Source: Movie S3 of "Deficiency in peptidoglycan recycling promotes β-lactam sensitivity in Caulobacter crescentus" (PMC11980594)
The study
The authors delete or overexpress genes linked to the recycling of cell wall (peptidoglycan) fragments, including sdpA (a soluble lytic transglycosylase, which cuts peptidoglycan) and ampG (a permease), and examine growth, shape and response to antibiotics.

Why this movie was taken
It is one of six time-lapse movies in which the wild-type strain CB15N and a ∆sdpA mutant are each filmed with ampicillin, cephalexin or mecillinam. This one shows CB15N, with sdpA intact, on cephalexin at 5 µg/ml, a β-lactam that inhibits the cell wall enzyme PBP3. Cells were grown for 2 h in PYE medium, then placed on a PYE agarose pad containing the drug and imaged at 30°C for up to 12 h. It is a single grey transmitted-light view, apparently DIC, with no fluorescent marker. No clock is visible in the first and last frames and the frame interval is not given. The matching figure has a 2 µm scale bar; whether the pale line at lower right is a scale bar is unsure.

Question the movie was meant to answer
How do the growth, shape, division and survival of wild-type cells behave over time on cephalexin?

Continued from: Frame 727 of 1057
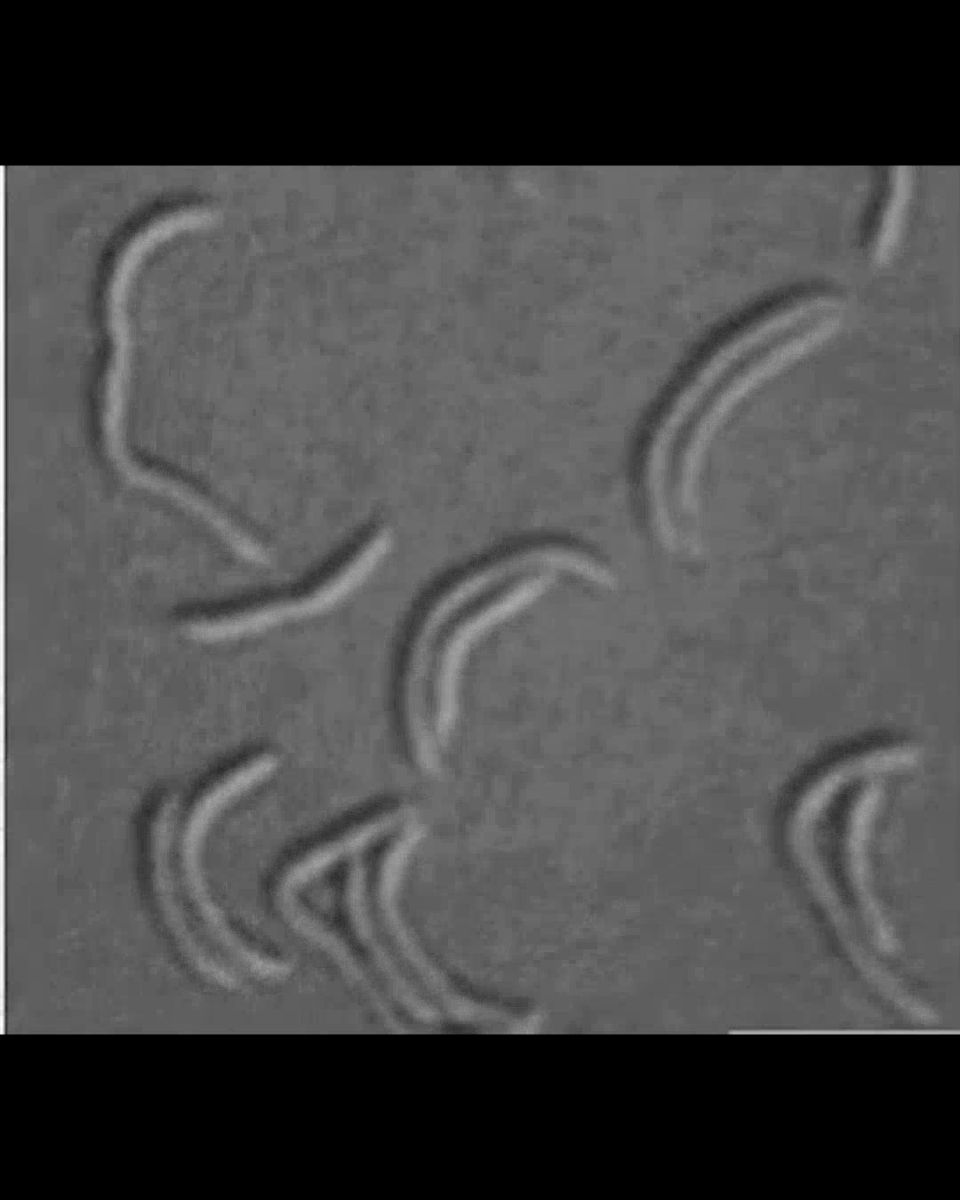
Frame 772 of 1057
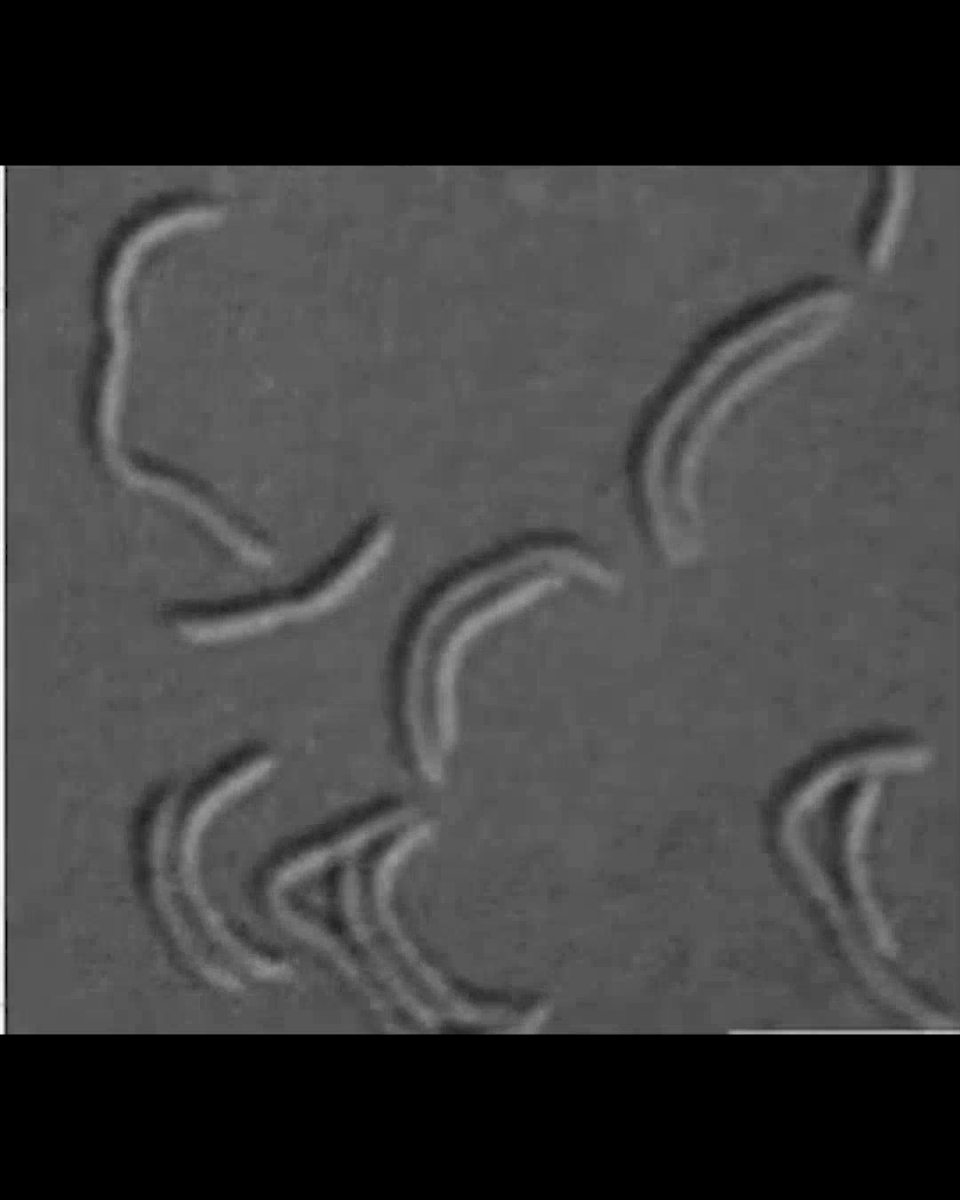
The cells are still elongating without dividing, and the gains are no longer confined to the leading members of each group. In the central pair the inner cell lengthens at both ends by very roughly 10%, while its outer partner gains only a few percent. Side-wall synthesis is therefore still active in the shorter cell, and the earlier difference probably reflected uneven growth or sliding rather than arrest. The outer lower-right cell extends at both ends, now running past the edge of view, and the central single cell gains about 3%.

In the upper-right pair it is the covered, convex-side cell that reaches further at its upper pole. The exposed cell's upper pole does not advance and its body keeps dimming slightly, which strengthens the view that it has stopped growing. The two lower poles now blur together, most likely close contact with the exposed cell's faded end, not fusion.

The upper-left cell gains little and its inflection neither deepens nor cuts through, so division there remains blocked if this was a constriction. No cell bulges or abruptly lyses over what would be half an hour in a 12 h movie.

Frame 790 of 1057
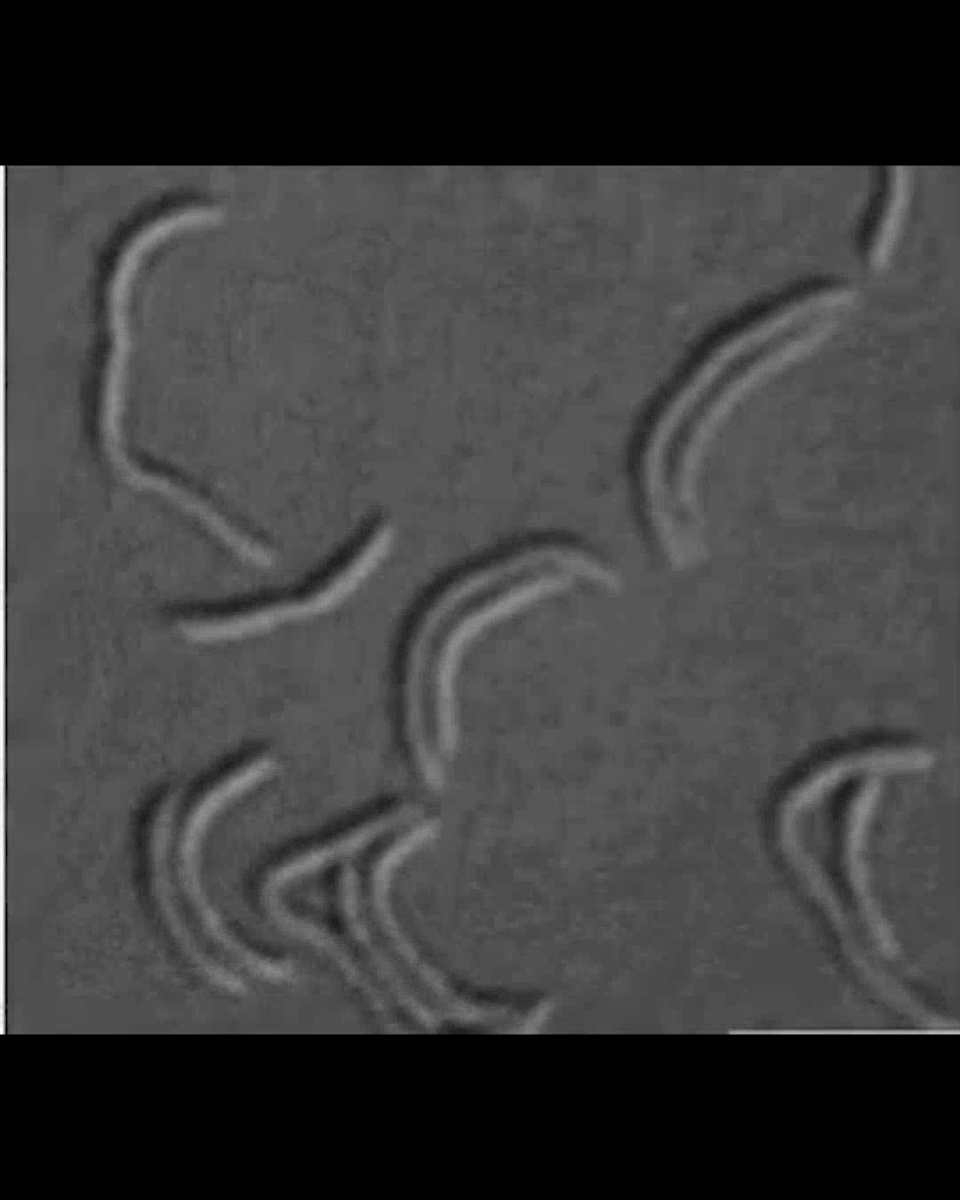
The cells barely lengthen over this short interval, about 12 minutes if the movie spans 12 h, and none divides. Growth has not stopped, however: the inner cell of the central pair extends its upper end a few percent further along its partner, supporting the earlier view that it is still inserting side wall.

The clearest change is in the lower-centre trio, where the outer cell's fold pushes slightly outward and its lower arm now shows a second, shallower bend. That fits continued wall addition in a cell whose ends are restrained by contact or adhesion, so extra length goes into buckling; a small slide of the cell could contribute.

The upper-left and central single cells show no clear gain, but so brief an interval cannot distinguish slow growth from arrest. The upper-left inflection again neither deepens nor cuts through. No cell bulges or lyses, so even the doubly bent wall still holds turgor.

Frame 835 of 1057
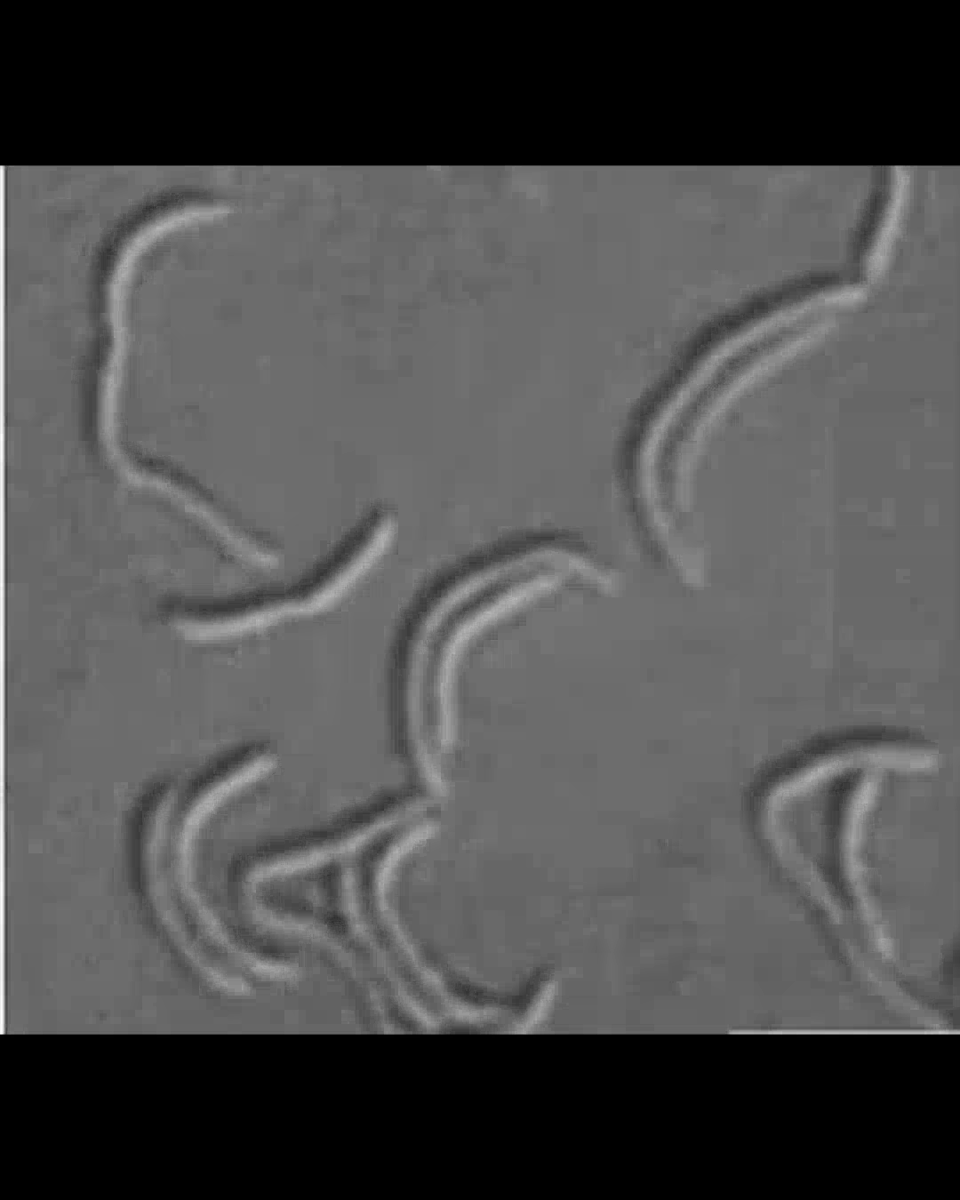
The cells are still elongating without dividing, and growth is clearest at free poles and in restrained bends. In the upper-right pair, the convex-side cell extends both ends by roughly 10% in total and its lower pole tapers well beyond its partner's visible body, so this cell has not arrested and the two are separate. Its exposed partner stays short and pale, with only a faint trace where its lower end used to lie, consistent with a cell that has stopped growing. At the pair's other end, the convex cell's upper pole meets the cell entering from the top edge. This is end-to-end contact between cells, not a division site.

The trio's outer cell and the outer lower-right cell both push their folds further outward, and the trio cell's lower arm curves more strongly back. This strengthens the idea that wall added between held ends drives buckling. The trio's inner cell instead extends its free, upturned end.

The upper-left cell gains only a few percent, and its midcell inflection remains uncut. No cell bulges or abruptly lyses, so over what would be half an hour in a 12 h movie, PBP3 inhibition still costs division more clearly than envelope integrity.

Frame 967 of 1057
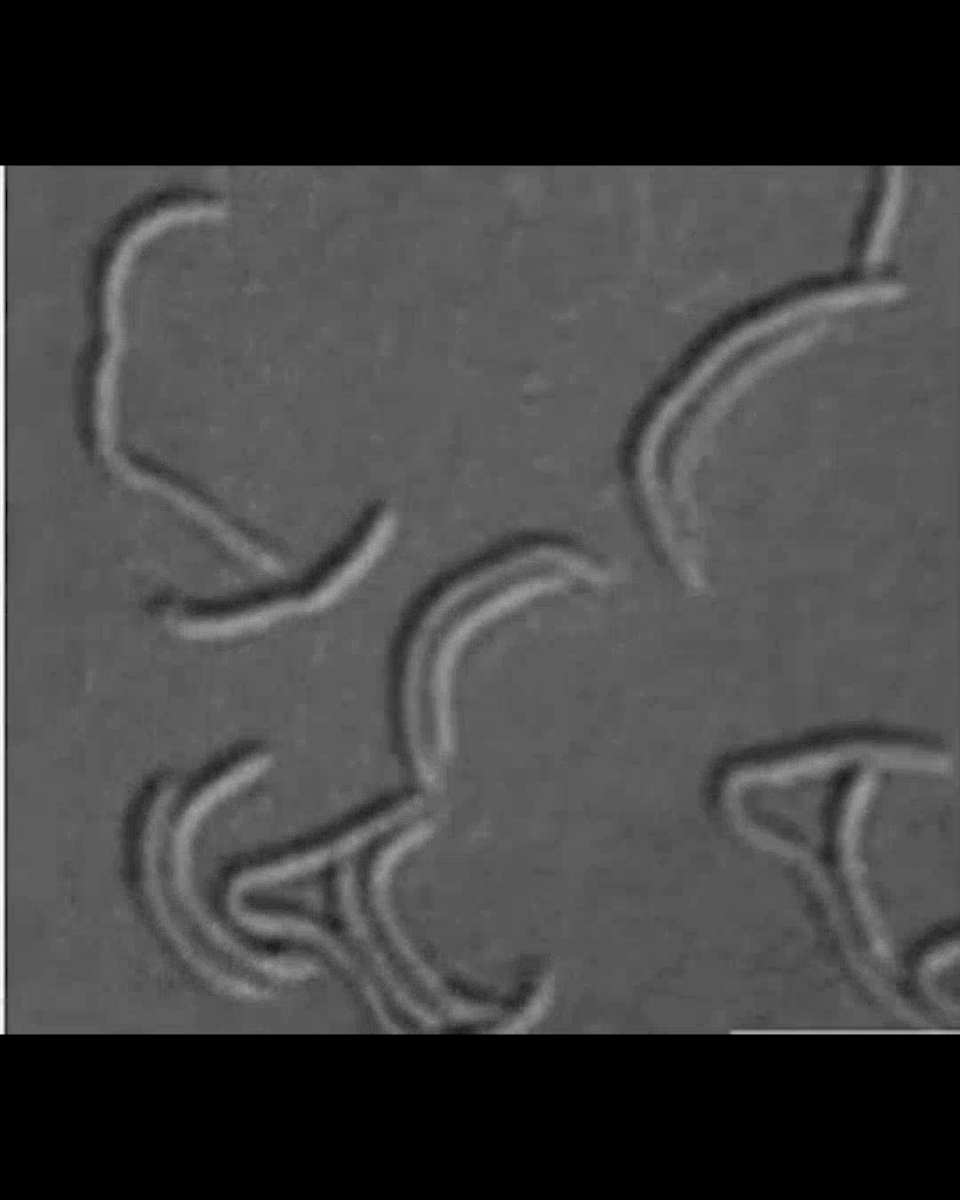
The cells are still elongating without dividing, and the added side wall is turning into stronger folds. The outer lower-right cell's fold advances outward steadily while its lower arm develops a second, opposing bend beside its partner. The trio's outer cell took this S-shape earlier, so the repeat strengthens the case for buckling between restrained ends, probably by adhesion or contact, rather than for a wall defect at one spot.

Free poles keep extending too. The convex-side cell of the upper-right pair pushes its upper pole past the neighbour it had met end to end, confirming separate cells. The inner cell of the central pair nearly reaches its partner's upper tip, and the upper-left cell's lower end grows against the central single cell.

A small dark feature appears at that central cell's outer pole; whether it is a stalk, debris or a focus effect is unclear. The upper-left inflection remains uncut, and no cell bulges or lyses over what would be about 1.5 h in a 12 h movie.

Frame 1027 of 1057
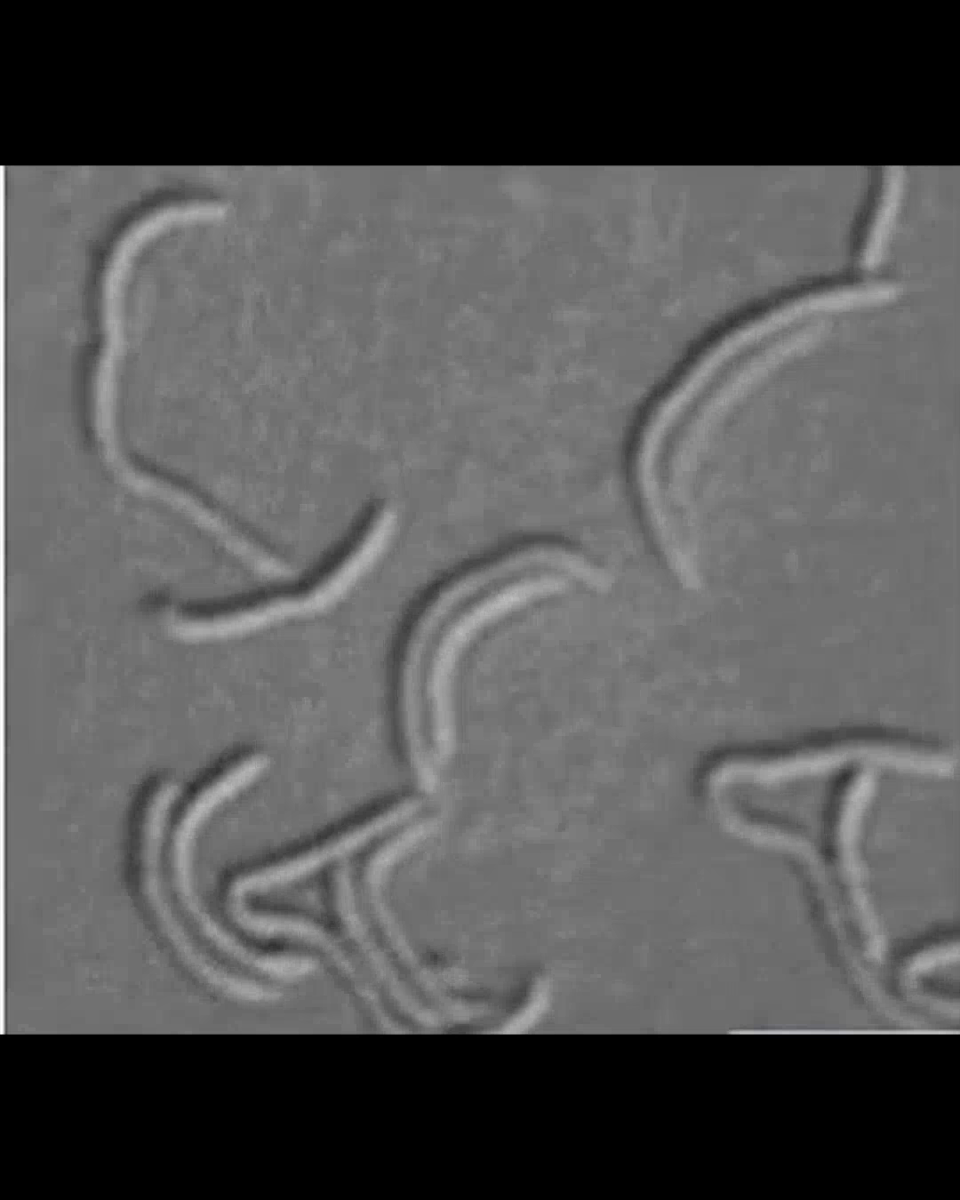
Elongation is now slow and uneven, and division is still absent. The outer lower-right cell changes most: its fold pushes steadily a little further outward and its lower arm bends back more, as continued wall addition between restrained ends would produce. A curved neighbour pushing in from the corner of the view may add to this by shoving the pair.

Most other cells, including the upper-right pair, the central pair and the trio's outer cell, show no clear length gain over what would be about 40 minutes in a 12 h movie. Their growth may be slowing as nutrients run down or as prolonged PBP3 inhibition takes a toll, but a softer image could hide small gains.

The trio's innermost cell grows paler while the cells touching it keep their contrast, and a small dark spot appears beside it. A local loss of density is possible, but so is a slight lift out of focus.

The upper-left cell's lower bend relaxes into a rounder curve without breaking, so it was a flexible bend in a continuous wall, not a division site. Its midcell inflection remains uncut. No cell bulges or breaks up, so most of these long filaments still hold turgor.

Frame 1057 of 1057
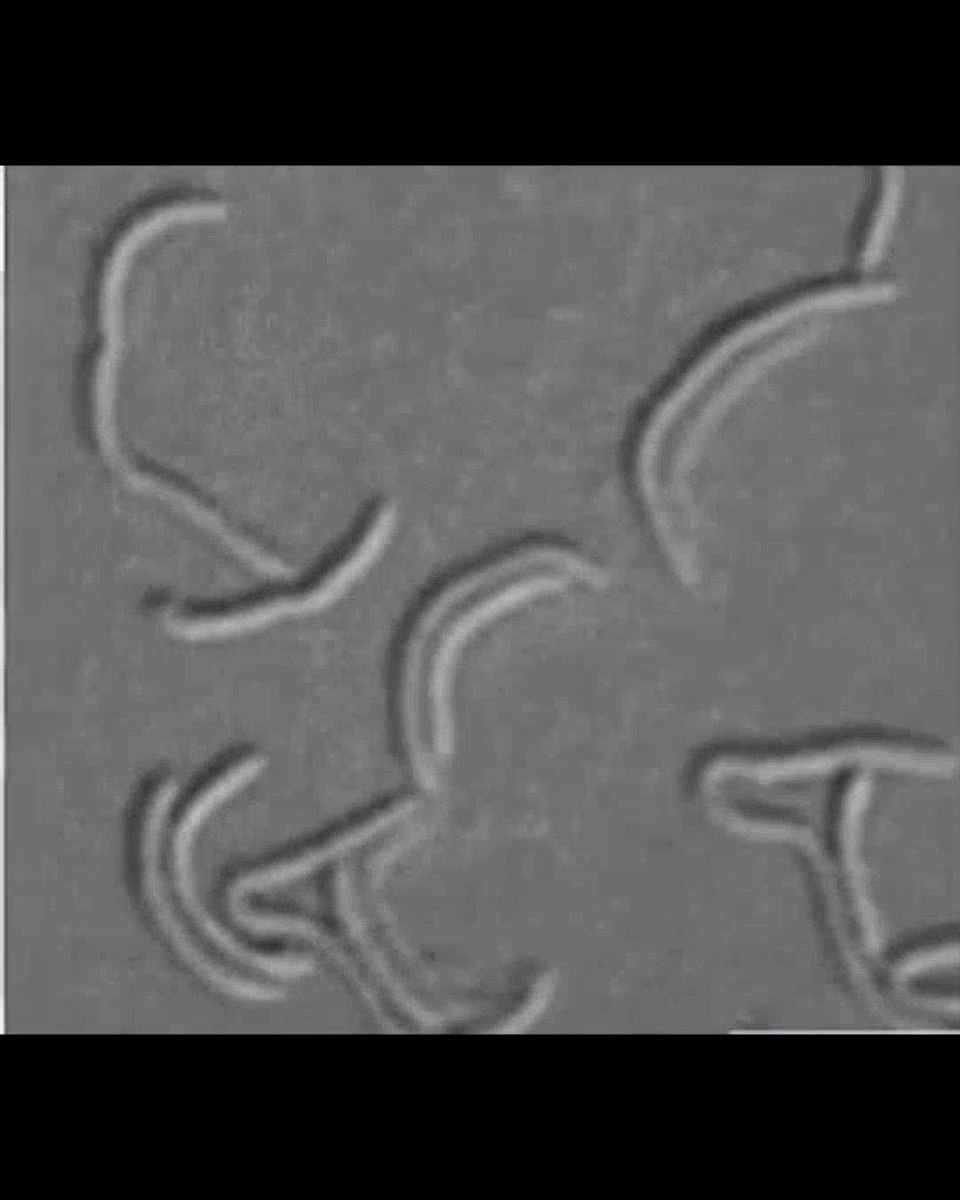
The trio's innermost cell now fades sharply, in two steps, while the cells touching it keep their contrast. It loses nearly half of its remaining contrast along its whole visible length and is left as a pale outline in place. That is how a cell looks when its envelope fails and dense cytoplasm leaks out, so it has probably begun to lyse; tilting out of focus is less likely but not excluded.

The outer lower-right cell is still folding: its bend creeps outward and its arms draw closer to parallel as the curved neighbour advances toward the pair. Wall addition between restrained ends and the neighbour's push may both contribute. Other cells show no measurable elongation over what would be about 20 minutes in a 12 h movie, too brief to show arrest.

The upper-left cell ends at about four and a half times its starting length, its midcell inflection still uncut. Across the movie, these cells became long filaments without a clear new division; only the lower-left siblings separated, probably from a septum largely built before the drug acted. Most envelopes withstood prolonged PBP3 inhibition without bulging, although intact shape does not prove that the cells could recover and divide.

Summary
*Caulobacter* cells normally alternate side-wall elongation with division, when PBP3 crosslinks new peptidoglycan at the FtsZ ring. With PBP3 inhibited by cephalexin, these cells kept elongating but stopped dividing. Frame 1 shows short curved rods, one kinked cell probably finishing division. Its two halves were clearly separate siblings by frame 217, and no other division was convincing.

Measured along its curve, the upper-left cell was about 1.75 times its starting length at frame 280 (about 3 h, if the movie spans 12 h; its images change at even steps), 3.3 times at 562 (6.4 h), 4.2 at 772 (8.8 h) and 4.5 at the end. The central single cell began slowly and roughly tripled. Growth in the upper-left cell halved after about frame 570 and nearly stopped after about 730. Width stayed roughly constant. From about frame 652, some filaments folded sharply, and by frame 1057 two had near-hairpin bends. None bulged. One cell, the exposed member of the upper-right pair, stopped lengthening by about frame 620 and slowly paled; the innermost cell of the trio faded sharply after frame 1030 and was probably lysing.

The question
The movie answers growth, shape and division clearly, and survival only partly. Wild-type cells elongate several-fold into thin filaments (frames 1, 280, 562, 772) and do not divide once any nearly finished septum resolves (1 to 217). They slow at different times: the upper-left and central single cells late (772 to 1057), while the convex upper-right cell and the inner cell of the central pair still gain 10–15% between 835 and 967. Most envelopes hold, even in folded cells, through frame 1057.

Survival is not complete or proven. The trio's innermost cell loses over 40% of its contrast after frame 1020 while its neighbours do not, as a leaking cell would. The upper-right cell's fading is slower and could be focus. There is no viability marker or washout. About a dozen cells and no untreated control mean the movie alone cannot assign a role to SdpA. In the companion ∆*sdpA* movie on cephalexin, three cells lengthened only about 1.2- to 1.4-fold early on, and one became a persistent pale ghost; its time scale may differ, and few cells were compared.

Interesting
1. The upper-left and central single cells keep a midbody notch or kink through frames 562, 772 and 1057. In the upper-left cell it lies about 40% of the way along, near where the waist in frame 1 lay. These could be stalled division sites that assembled without functional PBP3. Confidence is low to moderate, since bending can look similar. Imaging FtsZ-GFP with a fluorescent D-amino acid, then washing out the drug, would test this.

2. Elongation in the upper-left cell is roughly exponential until about frame 570, doubling in about 3.7 h on the 12 h scale, then slows, while the outer lower-right cell seems to continue. Nutrient depletion, crowding or a delayed cost of PBP3 inhibition could explain this. I am fairly sure of the slowing, not its cause. Fresh medium in a microfluidic chamber, with and without drug, would separate these.

3. Convex-side cells in two groups fold into similar S-shapes without breaking. Wall growth between restrained ends probably buckles them. CB15N (NA1000) carries an *hfsA* mutation and cannot secrete holdfast (PMC6581867), so agarose friction or neighbour contact is likelier than holdfast adhesion. Confidence is moderate; isolated cells, softer pads and a crescentin mutant would test it.

4. The two cells that fade are both on the concave side of a group. Shared crowding could harm them or simply tilt them out of focus. Confidence is low; a membrane-integrity dye during imaging would decide.

